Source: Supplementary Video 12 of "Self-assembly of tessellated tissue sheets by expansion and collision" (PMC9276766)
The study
The authors grow separate monolayers in silicone stencils on collagen-coated plastic, remove the stencils so that the tissues can spread, and film what happens where tissues meet. They vary tissue shape, size, cell density and cell type.

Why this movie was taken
It belongs to a set on places where three tissues come together, rather than two. The cells appear to be wild-type MDCK-2 canine kidney epithelial cells, the paper's standard line; the movie's own caption does not name them. No drug treatment is mentioned. There is one panel: phase contrast (grey, cell outlines) overlaid with membrane dyes that mark tissue of origin, magenta for the tissue at left and green for the tissues above and below. The dye dims as cells divide and spread, so edge cells can look nearly grey. Black is masked, cell-free area. 10× objective, one frame every 10 min, printed clock 0 to 1070 min. Scale bar 250 µm.

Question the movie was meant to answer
How do the edges, shapes and shared boundaries of three neighbouring tissues change over time around the place where they meet?

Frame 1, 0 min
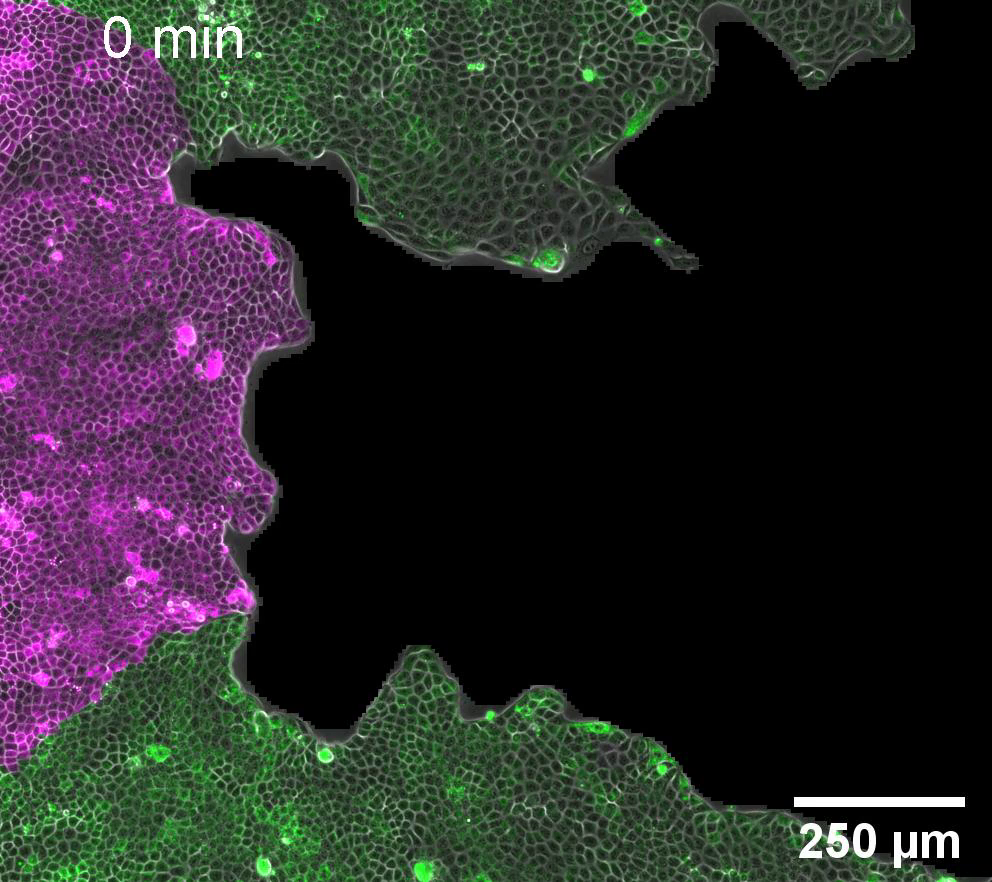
Three epithelial sheets, probably wild-type MDCK-2, are spreading into a shared cell-free space. In such sheets, cadherin-based junctions couple neighbouring cells mechanically, while cells at and behind the free margin pull on the collagen with lamellipodia; division adds cells. Opposing sheets generally lose their free edges on contact and form new junctions, and in related work denser tissue can displace sparser tissue. With three sheets, closing the gap should bring all three together at a tri-tissue junction, and the membrane dyes will show whose cells hold each boundary.

Spreading is already under way. The left tissue has met both neighbours, along a compact boundary with each, and the dyes show little mixing across them. Beyond these contacts the sheets face open substrate across a gap roughly 500 µm high between the upper and lower tissues. Their margins are uneven: the left tissue bulges in lobes, the lower one sends out a blunt multicellular finger, and the upper one a thin strand of stretched cells. Cells near the upper tissue's margin look larger than those packed inside the left tissue, suggesting lower density there. Between the upper and left tissues, a narrow bay about 100 µm across at its mouth will probably close early.

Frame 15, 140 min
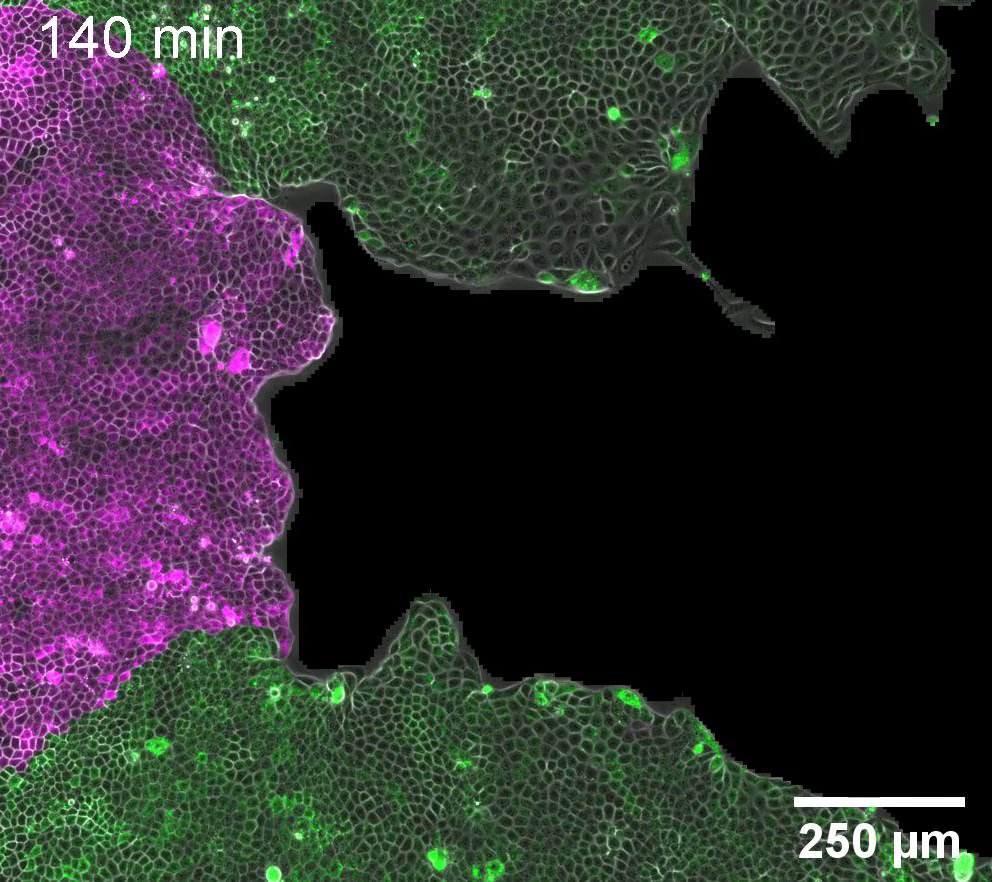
The sheets are zipping together from their corners. The upper and left tissues seal the bay between them from its closed end: their meeting point advances roughly 150 µm, and the mouth narrows to about half its width. Each new contact probably brings the next free edges within lamellipodial reach, so junctions form in sequence.

At the lower corner, left-tissue cells at the margin wrap around the lower tissue's tip in a small hook, carrying the three-way point of left tissue, lower tissue and open substrate toward the gap. The dyes still meet sharply, so the sheets join without visible mixing.

Indented margins catch up: the lower tissue's recess advances about 95 µm, its finger tip only about 75 µm, and a notch in the left tissue nearly fills. Purse-string actin may help, but phase contrast cannot show it. Marked cells inside the left tissue shift about 35 µm, as much as its leading lobe, so it advances as a coupled sheet. The upper strand bends, then lengthens while staying attached.

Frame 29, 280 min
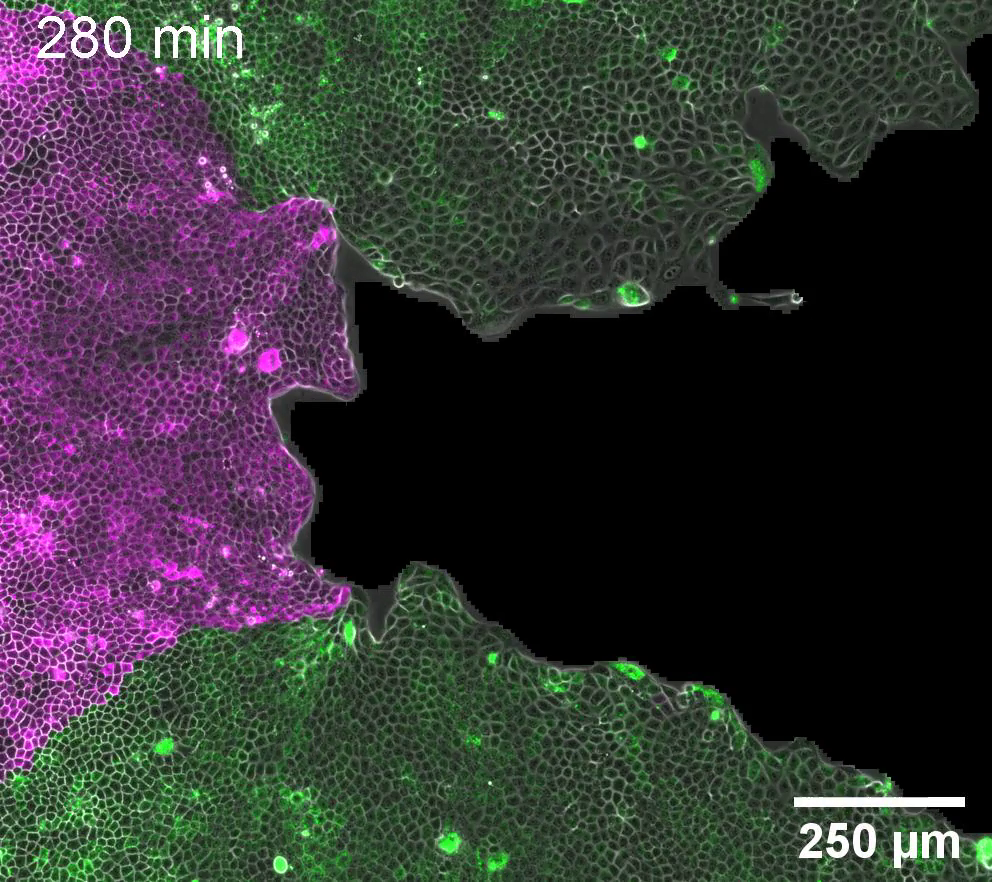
Both corners keep zipping, but the lower one now advances mainly through the lower tissue. Its marginal cells spread thin lamellae into the recess beside the finger, and a marked cell there is carried about 90 µm toward the gap. Cells behind it elongate and converge on the contact, suggesting pulling is concentrated there. The three-way point moves roughly 130 µm, and the left tissue's hook swings out into a wedge riding along the lower tissue, so it did not keep wrapping. The recess shrinks to a cleft, while the finger tip gains only about 50 µm.

The left tissue's boundary with the upper one shifts about 20 µm toward the upper side. Cells are packed about equally on both sides there, near 4,000 per mm², and adjoining upper-tissue cells drift some 25-30 µm, so shared flow explains the shift better than denser tissue displacing sparser tissue. The upper sheet's marked cells move about 115 µm near its distal free margin but 45 µm further inside, so that sheet is probably stretching. It overtakes the strand's base while the strand's tip stalls and rounds up, showing that the strand is not leading the advance.

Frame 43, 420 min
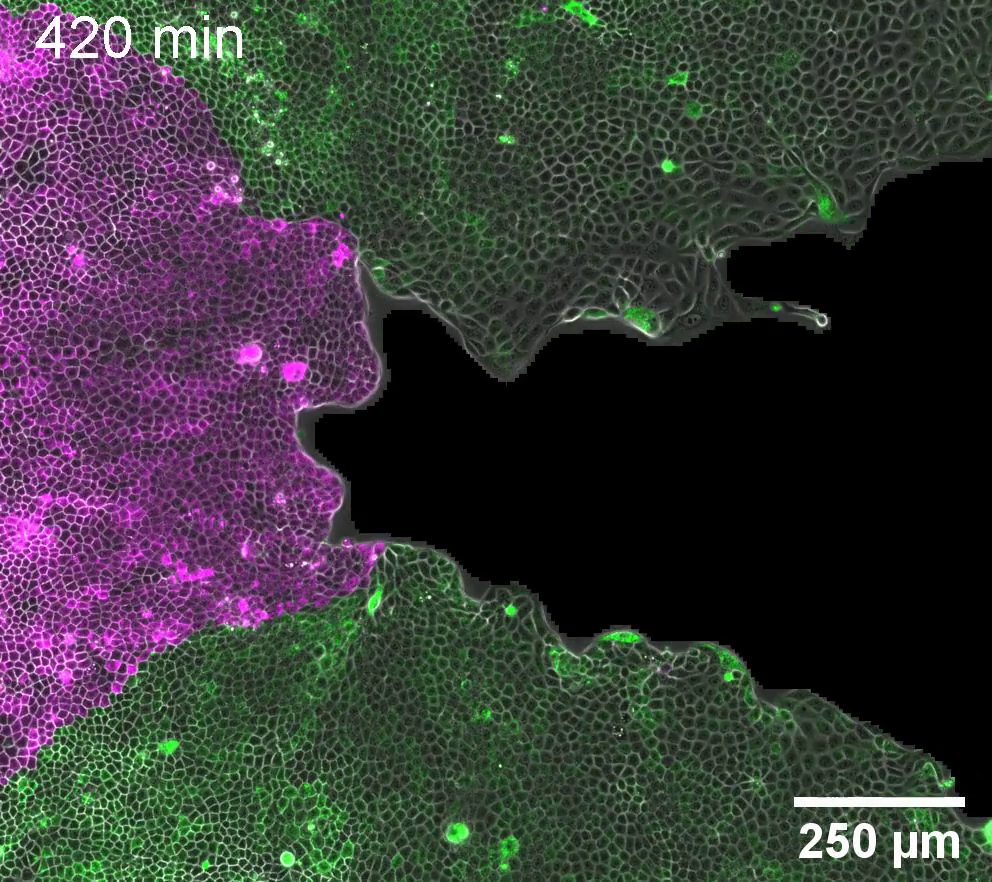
The lower corner finishes sealing, then slows. Lower-tissue cells and their lamellae fill the cleft by about 330 min, and the left tissue's wedge then rides up the former finger's flank, reaching its shoulder by about 400 min. The three-way point moves roughly 75 µm, against 130 µm before, probably because little recess is left to zip across. A marked lower-tissue cell beside the contact elongates along the advance and moves about 60 µm, while one deep in the sheet shifts only about 20 µm, so the margin is outrunning the interior.

The upper tissue sharpens its bulge into a V-shaped multicellular finger that advances about 70 µm, with flank cells aligned toward the tip, suggesting tension focused there. Farther along, two lobes of this tissue fuse across their notch. The strand drops from view between about 290 and 390 min, probably cropped by the mask, then reappears with a rounded tip cell about 50 µm further out by 420 min, half the advance of the nearby lobes.

Marked cells on both sides of the upper–left boundary drift about 40 µm toward the gap, and the boundary's lower stretch shifts about 30 µm with them. Cells stay similarly packed on both sides, which again fits shared flow rather than displacement.

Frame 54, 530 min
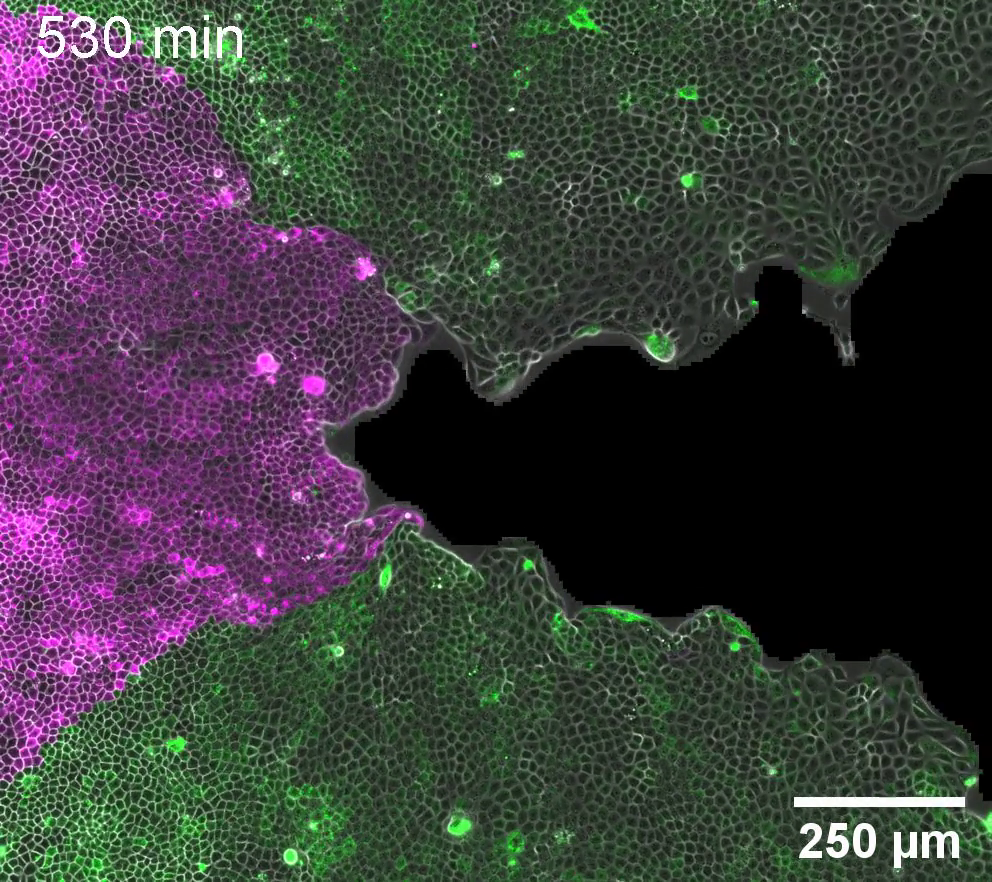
The upper corner zips again, now mainly through the left tissue. Its shoulder cells spread into the closed end of the bay, fastest after about 490 min, and the contact advances roughly 90 µm. Marked cells on either side drift about 45 µm, so shared flow probably explains about half.

At the lower corner, left-tissue cells crest the former finger's shoulder and extend over its front, taking the three-way point about 70 µm further. Beside them the lower tissue's margin straightens into a smooth, bright edge and barely advances, suggesting tension along it, possibly an actin cable. The adjacent lobe moves about 65 µm.

The upper tissue's V-shaped finger blunts and slows to about 30 µm. Farther out, fanned cells converge on a marked promontory that advances about 95 µm, suggesting pulling shifts there. The old strand breaks by 460 min: its marked inner cell recoils about 40 µm within 10 min, as a cell at the strand's base rounds up and then apparently divides by about 490 min. The strand's rounded tip cell leaves view. At 510 min a similar cell sits within about 20 µm of its last position, now tied by a thin thread to the promontory, so the sheet has probably recaptured a stranded cell that the mask had hidden.

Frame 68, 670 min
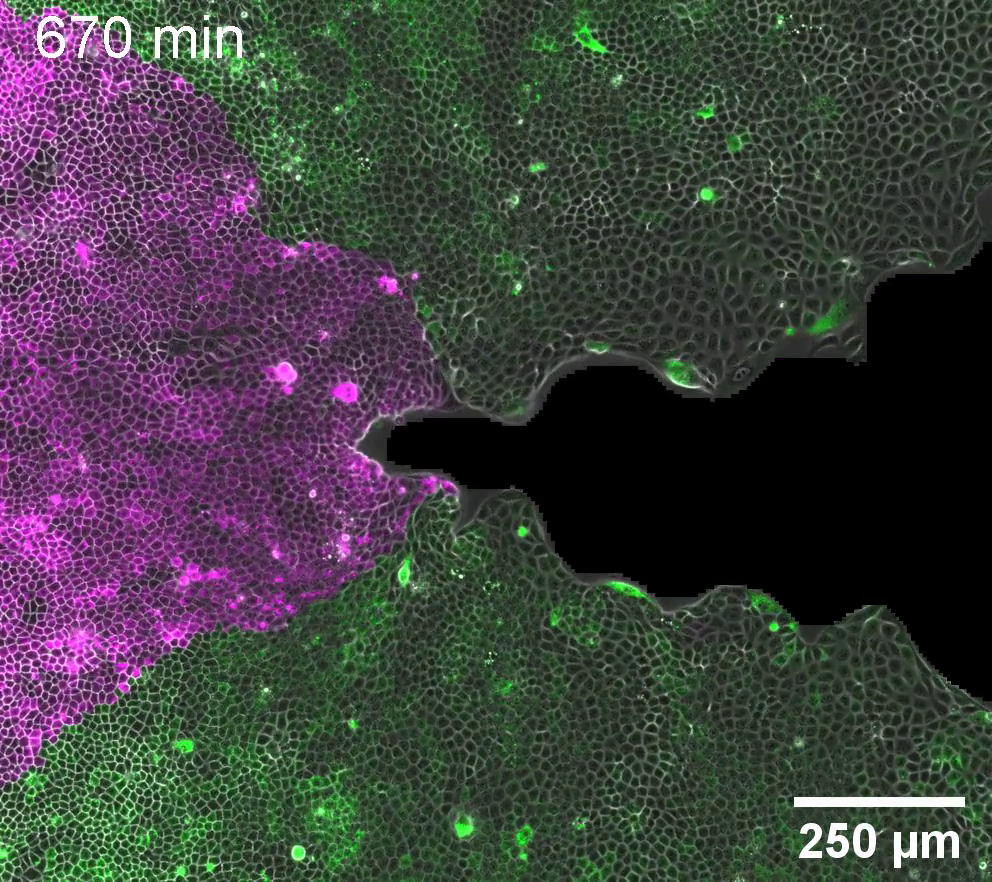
The three sheets are enclosing the left tissue's free margin, bringing the future tri-tissue junction closer: the two contact points where it meets its neighbours approach from about 290 to 135 µm apart. At the upper corner, left-tissue cells and the flank of the blunted finger spread into the remaining bay, filling it by about 620-650 min, and the contact advances roughly 120 µm. Marked left-tissue cells move only 35-50 µm, so new contact formation outpaces sheet flow.

At the lower corner, the left tissue's hook and the lower tissue's tip advance together by about 70 µm, with lower-tissue cells elongating behind them. The neighbouring lobe gains about 80 µm, while the smooth edge between lags and, from about 580 min, folds into a cleft. A cable, if present, did not hold that edge straight.

Farther out, upper-tissue cells fill the recess beside the promontory. Their margin engulfs the strand, whose tip had again barely advanced, confirming that collective spreading, not the strand, drives this front.

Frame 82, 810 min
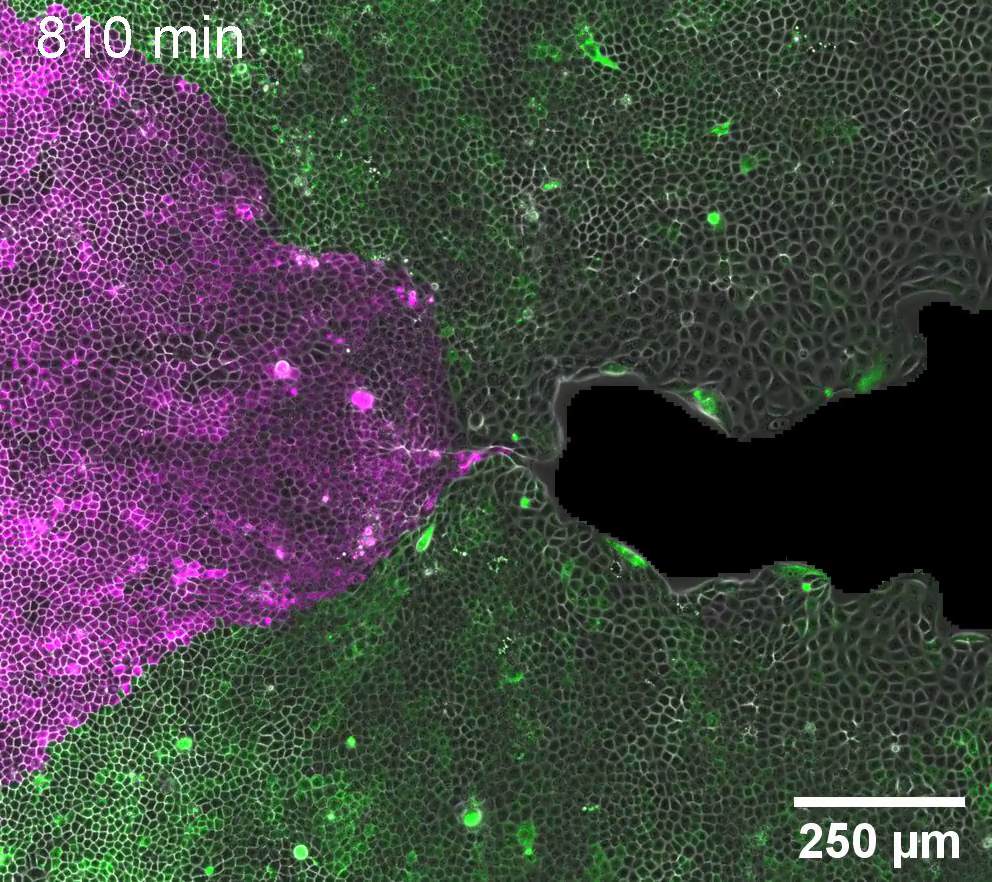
The three sheets form their tri-tissue junction, and the left tissue loses its last free margin. Until about 740 min its narrow inlet closes mainly by flank approach: the upper tissue's finger and the lower tissue's lobe reduce the mouth from about 90 to roughly 40 µm, and the lower cleft fills. A broad lamella from the left tissue's upper flank then reaches across to the former hook. By about 760-770 min the flanks have met midway along the inlet, cutting off a small pocket at its blind end, and this pocket fills by about 790-800 min. The inlet therefore does not simply zip outward from its blind end; opposing lamellipodia probably come within reach first where the flank bulges. The phase-bright seam marks left tissue fused to itself, not a tissue boundary.

Former hook cells form a slim tongue wedged between the neighbours, and just beyond its tip upper and lower cells appear to meet, leaving a small open wedge. Their shared dye will not reveal mixing there.

Marked left-tissue cells behind the inlet move only 0-25 µm, but those in its upper flank move about 30-45 µm and lower-tissue cells near the junction about 40-55 µm. Both flanks, including the left tissue's own, therefore converge to enclose it. Farther out, the upper promontory gains about 75 µm, narrowing the remaining gap.

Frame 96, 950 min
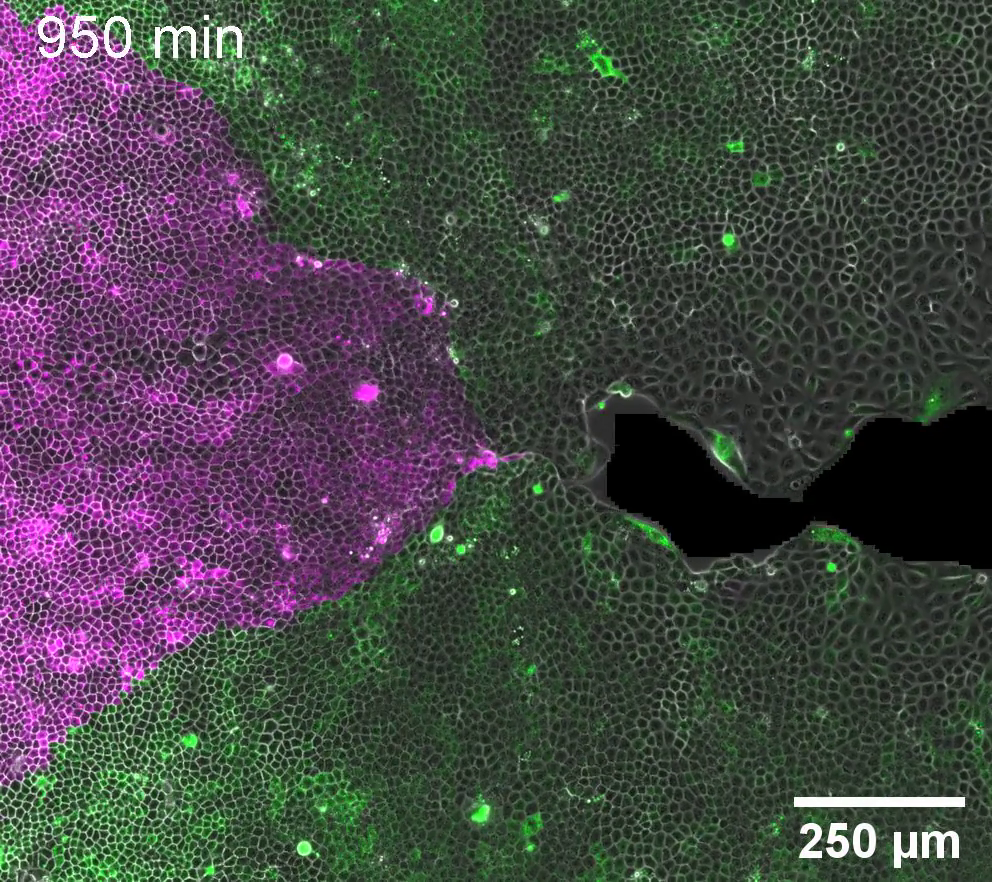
The tri-tissue junction slows to a creep while the upper and lower sheets keep zipping beyond it. The left tissue's tip advances only about 20 µm and marked cells behind the closed inlet shift 10-15 µm, probably because neighbours now block its free space; cells in its upper flank still drift about 30 µm. The self-fusion seam fades into ordinary-looking epithelium, consistent with remodelled junctions, and the left tissue's shoulders fill in around the tongue to make a tapered point. The dyes still meet sharply. Beyond the tip, the upper-lower contact lengthens by roughly 70 µm, with broad lamellae at the gap's closed end.

Farther out, the upper promontory advances steadily by about 110 µm and a lower-tissue lobe rises to meet it, narrowing the gap between them from about 190 to 35 µm. Contact there would isolate a pocket. In the upper sheet, a marked marginal cell moves about 70 µm, but ones deeper in move 40 and 25 µm, so it is stretching toward open substrate. The outermost upper recess gains roughly 140 µm as large, spread cells fill it.

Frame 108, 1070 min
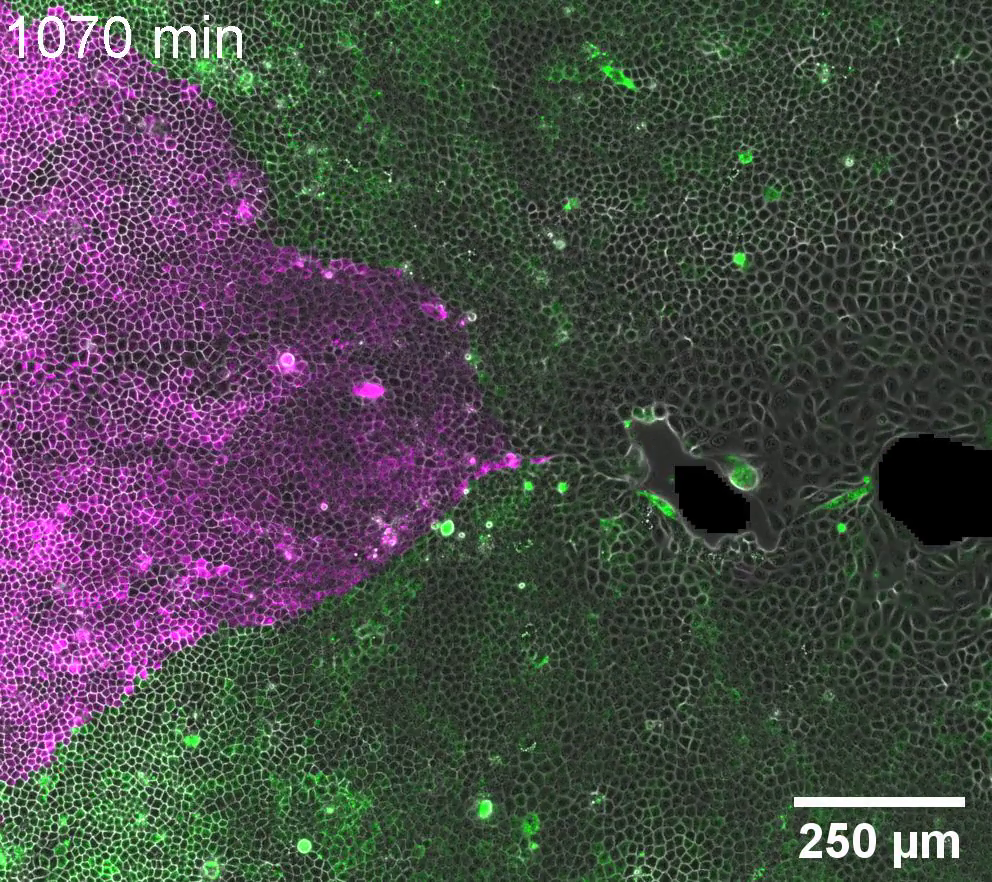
The upper and lower sheets bridge the gap, isolating an open pocket beyond the tri-tissue junction. The upper promontory's lamellae reach the lower lobe by about 970-990 min, and the contact zips outward: the outer edge of the bridge moves about 60 µm by 1010 min but only 30 µm afterwards. A marked lower-tissue cell there lengthens and tilts along the bridge, suggesting tension. The pocket narrows from about 280 to 215 µm between 990 and 1070 min, yet stays open and irregular, with lamellae along its edge. That fits crawling and zipping better than a dominant purse-string.

The left tissue's tip is still being drawn out: its tongue extends about 40 µm into a thread and the nearby upper boundary shifts about 25 µm, while most marked cells inside barely move and the upper-flank ones slow to about 5-20 µm. By about 1010 min a dim gap roughly 10 µm long separates the outermost dyed stretch from the rest, and both travel on together. An end cell may be detaching, or its link may be too faint to see. Neighbouring lower-tissue cells move about 35 µm the same way, so their flow probably drags the tip along. Otherwise the dyes show no obvious mixing.

